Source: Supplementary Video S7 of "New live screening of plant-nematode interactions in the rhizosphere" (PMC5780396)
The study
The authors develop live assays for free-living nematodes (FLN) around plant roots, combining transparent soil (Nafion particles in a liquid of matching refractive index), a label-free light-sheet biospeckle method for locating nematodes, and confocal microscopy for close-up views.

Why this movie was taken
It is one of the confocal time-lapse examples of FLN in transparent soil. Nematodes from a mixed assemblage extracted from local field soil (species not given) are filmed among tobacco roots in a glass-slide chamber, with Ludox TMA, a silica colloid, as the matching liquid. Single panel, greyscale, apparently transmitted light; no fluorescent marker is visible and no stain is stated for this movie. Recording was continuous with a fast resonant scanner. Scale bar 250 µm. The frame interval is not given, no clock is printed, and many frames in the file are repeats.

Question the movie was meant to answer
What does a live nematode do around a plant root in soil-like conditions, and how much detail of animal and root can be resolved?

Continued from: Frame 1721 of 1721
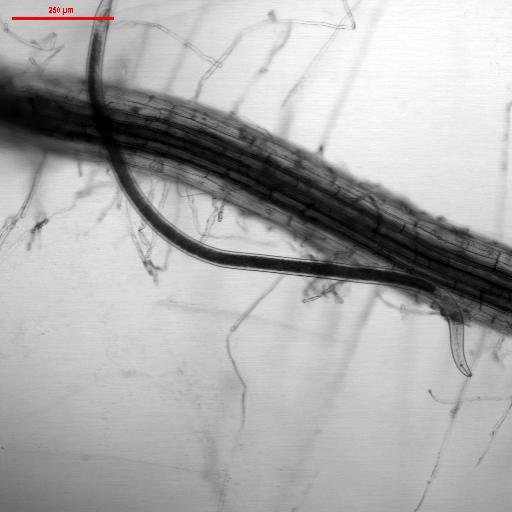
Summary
A nematode crawls by passing body-wall muscle bends along a pressurised trunk, and these give thrust only where the flanks find something to push on. Here a roughly 1.5 mm animal, probably stylet-bearing, works its way along a tobacco root in halting cycles (no clock, so times are frame numbers).

Bends run from head to tail from the start: the first travels about 400 µm down the body by 185 for only 60–70 µm of advance. The animal then folds into a loop with no net gain (189–293), sweeps its head through open liquid (297–513), and slides about 150 µm along the root by 729. Waves continue through 809–1109 with almost no progress. By 1277 a large bend reaches the tail; by 1289 the front holds while the rear is pushed back. It gains about 100 µm by 1449 and more by 1573, slips back about 50 µm as its loop opens sideways (1589–1661), and advances again to 1721.

From first frame to last, the front of its intestine moves about 550 µm along the root, roughly a third of body length. The root crossing ends within about 65 µm of where it began, with about 500 µm more trunk past it, so the body really did thread forward despite slip. Hairs bend and drag while the root holds still.

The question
The movie answers this partly. The animal crawls along the root with much slip, sweeps its head and pushes through root hairs (185, 513, 729, 1449, 1573, 1721). The frames resolve body outline, intestine, clear end regions, root cell files and single hairs. In the exposed head they also resolve a dark median rod about 33 µm long with a basal knob (clearest within 297–513, and at 1289, 1697 and 1721). That is very like a stylet, so the head's identity rests on mouthparts as well as on wave direction and travel. Stylets of this length occur in plant-feeding lance nematodes (PMC8015359) and some dorylaims (PMC8015317), so neither species nor diet can be read from it. Stylet thrusts and pharyngeal pumping are not seen. Neither feeding nor root entry is seen: the head's outline can usually be followed over or under the root, and it reappears freely at 297, 1289 and 1697. Index-matched soil particles cannot be picked out, so their part in thrust is unknown. One animal cannot show typical behaviour.

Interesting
First, passing contact reshapes root hairs. A far-side hair, straight at frame 1, is kinked by 293 and still so at 1721. The long near-side hair, already bent at frame 1, loses that kink by 729 and has a new knee from 1453. Deformation is clear, but damage is a guess, since these hairs may already have been weak or dead. Viability dye and cytoplasmic-streaming imaging before and after contact would test it.

Second, progress may depend on what the flanks touch. The largest gains come when the trunk lies along the root edge and hair bases (513–729, 1289–1573), while waves in a loop standing off the root mostly slip (809–1109, 1593–1661). I am fairly sure of the slip and unsure of its cause. Midline tracking on hairless and hairy roots, at different particle densities, would separate hair, root and particle support.

Third, a head that probably carries a stylet keeps returning to the root margin. This could be a plant feeder exploring for a feeding site, touch-guided following, or simple confinement by the slide. Confidence is low; an inert fibre beside a living root, with many animals filmed closely enough to see stylet thrusts, would distinguish these.

